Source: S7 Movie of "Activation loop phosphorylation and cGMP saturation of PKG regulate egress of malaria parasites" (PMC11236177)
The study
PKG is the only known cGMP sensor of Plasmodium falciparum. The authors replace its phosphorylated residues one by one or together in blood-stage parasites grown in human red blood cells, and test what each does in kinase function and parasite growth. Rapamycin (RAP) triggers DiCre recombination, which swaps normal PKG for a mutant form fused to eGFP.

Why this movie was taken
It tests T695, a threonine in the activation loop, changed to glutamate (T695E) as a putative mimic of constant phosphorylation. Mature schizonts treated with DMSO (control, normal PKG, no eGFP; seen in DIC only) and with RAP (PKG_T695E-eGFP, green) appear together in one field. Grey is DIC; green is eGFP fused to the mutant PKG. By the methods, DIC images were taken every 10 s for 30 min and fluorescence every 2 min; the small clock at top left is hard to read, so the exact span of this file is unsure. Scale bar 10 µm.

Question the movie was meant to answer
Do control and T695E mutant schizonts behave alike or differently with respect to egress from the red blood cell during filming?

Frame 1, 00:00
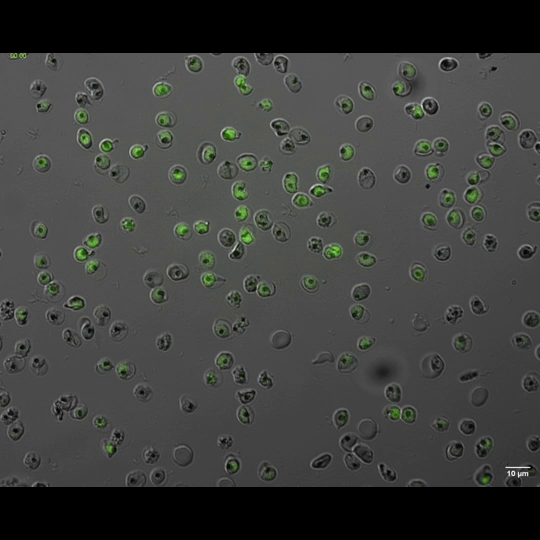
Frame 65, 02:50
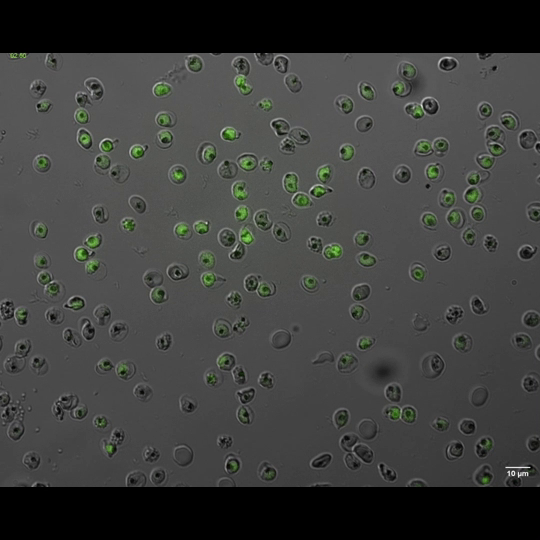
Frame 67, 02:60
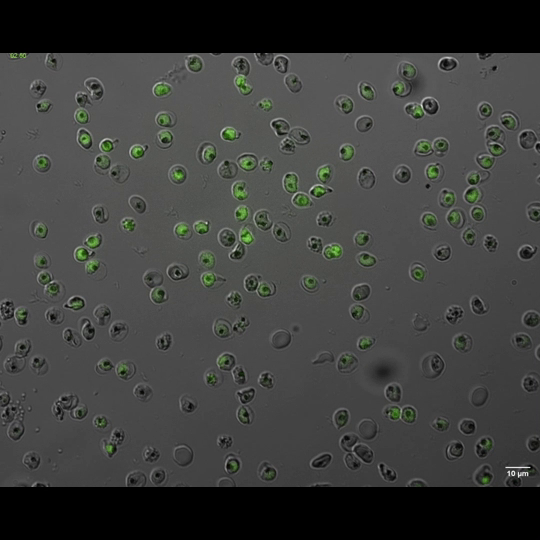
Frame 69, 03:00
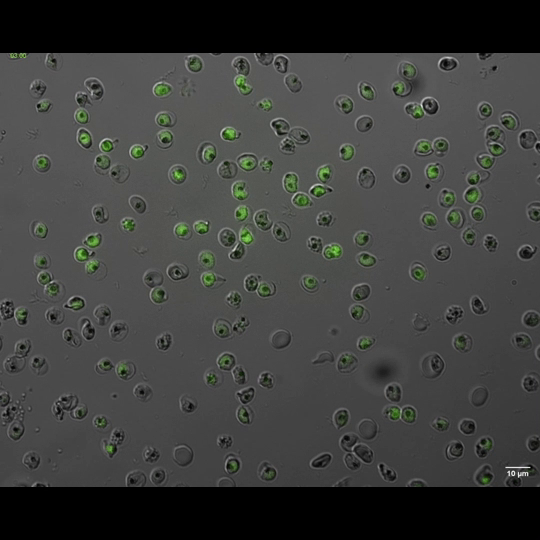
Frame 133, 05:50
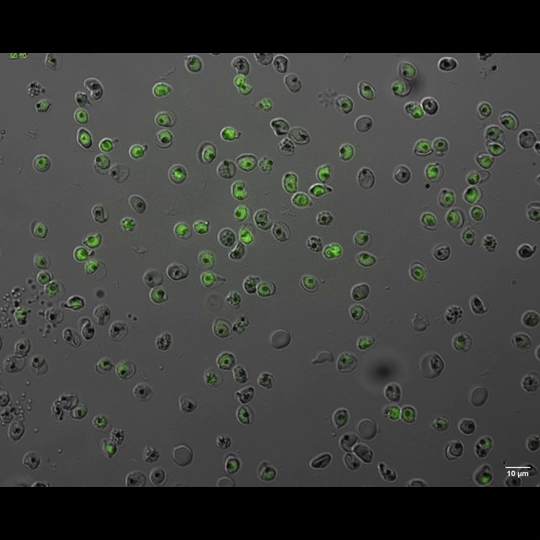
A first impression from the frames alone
Starting form is unevenly shared between the genotypes, so the informative mutants may be few. The unlabelled schizonts in the central region that rupture are already knobbly, segmented packets in the first frame. Smooth unlabelled schizonts there, including a group around one bright mutant, stay closed just as mutants do. Most clearly eGFP-positive parasites are smooth or kidney-shaped with visible host cell, and only a few are knobbly. Comparing 13 ruptures with 60 to 70 closed mutants may therefore overstate the evidence, because the fair comparison is knobbly mutants with knobbly controls. The imbalance could mean RAP-treated parasites are less mature, or that T695E prevents parasites from reaching the knobbly form, which would itself be a phenotype.

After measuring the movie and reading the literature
Few mutant parasites looked ready to burst
Of 14 malaria parasites that burst in this film, 12 already looked like knobbly packets at the start, a form I saw in only 4 of 91 green mutants, so the film is a small test of the mutation, although none of those four burst.

The first reader suspected that this film compares unlike with like: controls that burst were already knobbly packets, while most mutants were smooth. Two needed tests could not be run: fully blind scoring by a second person, and age-matched release with staging markers. One test came out against the claim: a classifier trained on grey images of unlabelled cells found knobbly-like scores equally often in both genotypes, 16 of 69 and 19 of 91.

By eye, the core holds. I scored 160 infected cells from shuffled grey patches, then added outcome and illumination-corrected eGFP. Fourteen ruptured, all unlabelled: 12 of 14 knobbly, 2 of 11 intermediate and none of 44 smooth. No smooth mutant ruptured either (0 of 64), so smooth cells are uninformative here. Knobbly cells made up 14 of 69 unlabelled but 4 of 91 green cells (p=0.002). The difference weakens at strict eGFP cut-offs (p=0.12) and vanishes when knobbly and intermediate are pooled (25 of 69, 27 of 91). Hence "partly confirmed".

The warning about overstated evidence is right but does not overturn the result. Among knobbly cells, rupture was 12 of 14 against 0 of 4 (p=0.005), and a form-stratified permutation gives p=0.0006. The smallest strict subset, 2 of 3 against 0 of 3, cannot decide.

Why the imbalance exists is untested. The T695A film leans the same way, 17 of 25 against 0 of 19, leaving no matched mutants; there, knobbly controls ruptured less often, about 4-5 of 17. With normal PKG-eGFP, strict knobbly shares are similar (3 of 19, 2 of 27), and only the pooled class reverses, 14 of 19 against 3 of 27. This shows that cultures can differ without a kinase defect, but two T695 films leaning together also fits a PKG-dependent step into the knobbly form. I favour stage or preparation mismatch, at about 55%. A maturation block is unlikely: PKG-null and seven-site mutants mature normally (PMC7081069), and Fig 4F shows a segmented T695A schizont.

In the passages and figures I read, the paper gives no starting form or cell counts for this film, but supports the block by growth, SERA5 release and AMA1 movement. Others restrict analysis to segmented schizonts (PMC11731718) or check DNA content, release from Compound 2 and swap dye (PMC7858053).

The decisive test is to hold both cultures in Compound 2 to full maturity, mark membranes and DNA, wash out, and compare segmented cells only. This is a caution about one film's weight, not new biology.

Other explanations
1. PKG activity is needed to adopt or hold the knobbly form (about 22%); form-matching would then condition on a step of the pathway. For: deficit in 2 of 2 T695 films and 0 of 1 normal-PKG film; PKG-null parasites show none of the changes that precede egress (PMC7081069). Against: 4/91 knobbly T695E cells in S7; some green knobbly cells in S2/S3 by eye, uncounted.
2. T695E blocks maturation or segmentation (about 5%). Against: a RAP-treated T695A schizont, not T695E, shows a many-merozoite rosette (Fig 4F); the phosphoproteomics method describes highly segmented schizonts; PKG-null and seven-site mutants mature with normal Giemsa morphology.
3. Observer or overlay artefact: green masks knobs or biases scoring (about 15%). For: machine null, codec traces, imperfect blinding. Against: knobs are plain in green cells 34, 91, 102 of S7 and 3, 40 of S1.
4. Uneven illumination hides dim mutants among unlabelled cells (about 3%). For: the share test weakens to p=0.12 at strict cut-offs. Against: valley near 0.3 after correction.

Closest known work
Nearest: PMC7081069 (opened). Same group and system: PKG-null and seven-site-mutant parasites mature normally, look like controls in Giemsa, and show no pre-egress changes after Compound 2 release. Differs: not T695E; no form-matched rupture rates in passages read.
PMC11731718 (opened): restricts analysis to segmented schizonts with a vacuole reporter; 19.8% of control segmented schizonts egress in 30 min. Same idea of choosing the at-risk stage; PP1, not PKG.
PMC7858053 (opened): GCalpha nulls shown to have normal DNA content and segmentation, filmed after C2 release with dye swap, six videos; the controls missing here.
PMC3649973 (opened): mature schizont preparations can be about 75% non-segmented; inhibitors stall mature segmented schizonts.
Left as new: only the per-form counts for this film.

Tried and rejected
First segmentation failed at the letterbox border and was redone, with clusters split by hand. Texture and dark-spot counts were poor proxies for knobbliness (AUC 0.77 and 0.54). The trained classifier gave no genotype difference and is kept as contrary evidence. First S6 gallery was badly scaled, redone. Raw eGFP left central cells ambiguous, so illumination was fitted. An earlier draft of this report called the S1 reversal as large as the S7 imbalance; that holds only for the pooled class, so the claim was narrowed and its probability lowered.

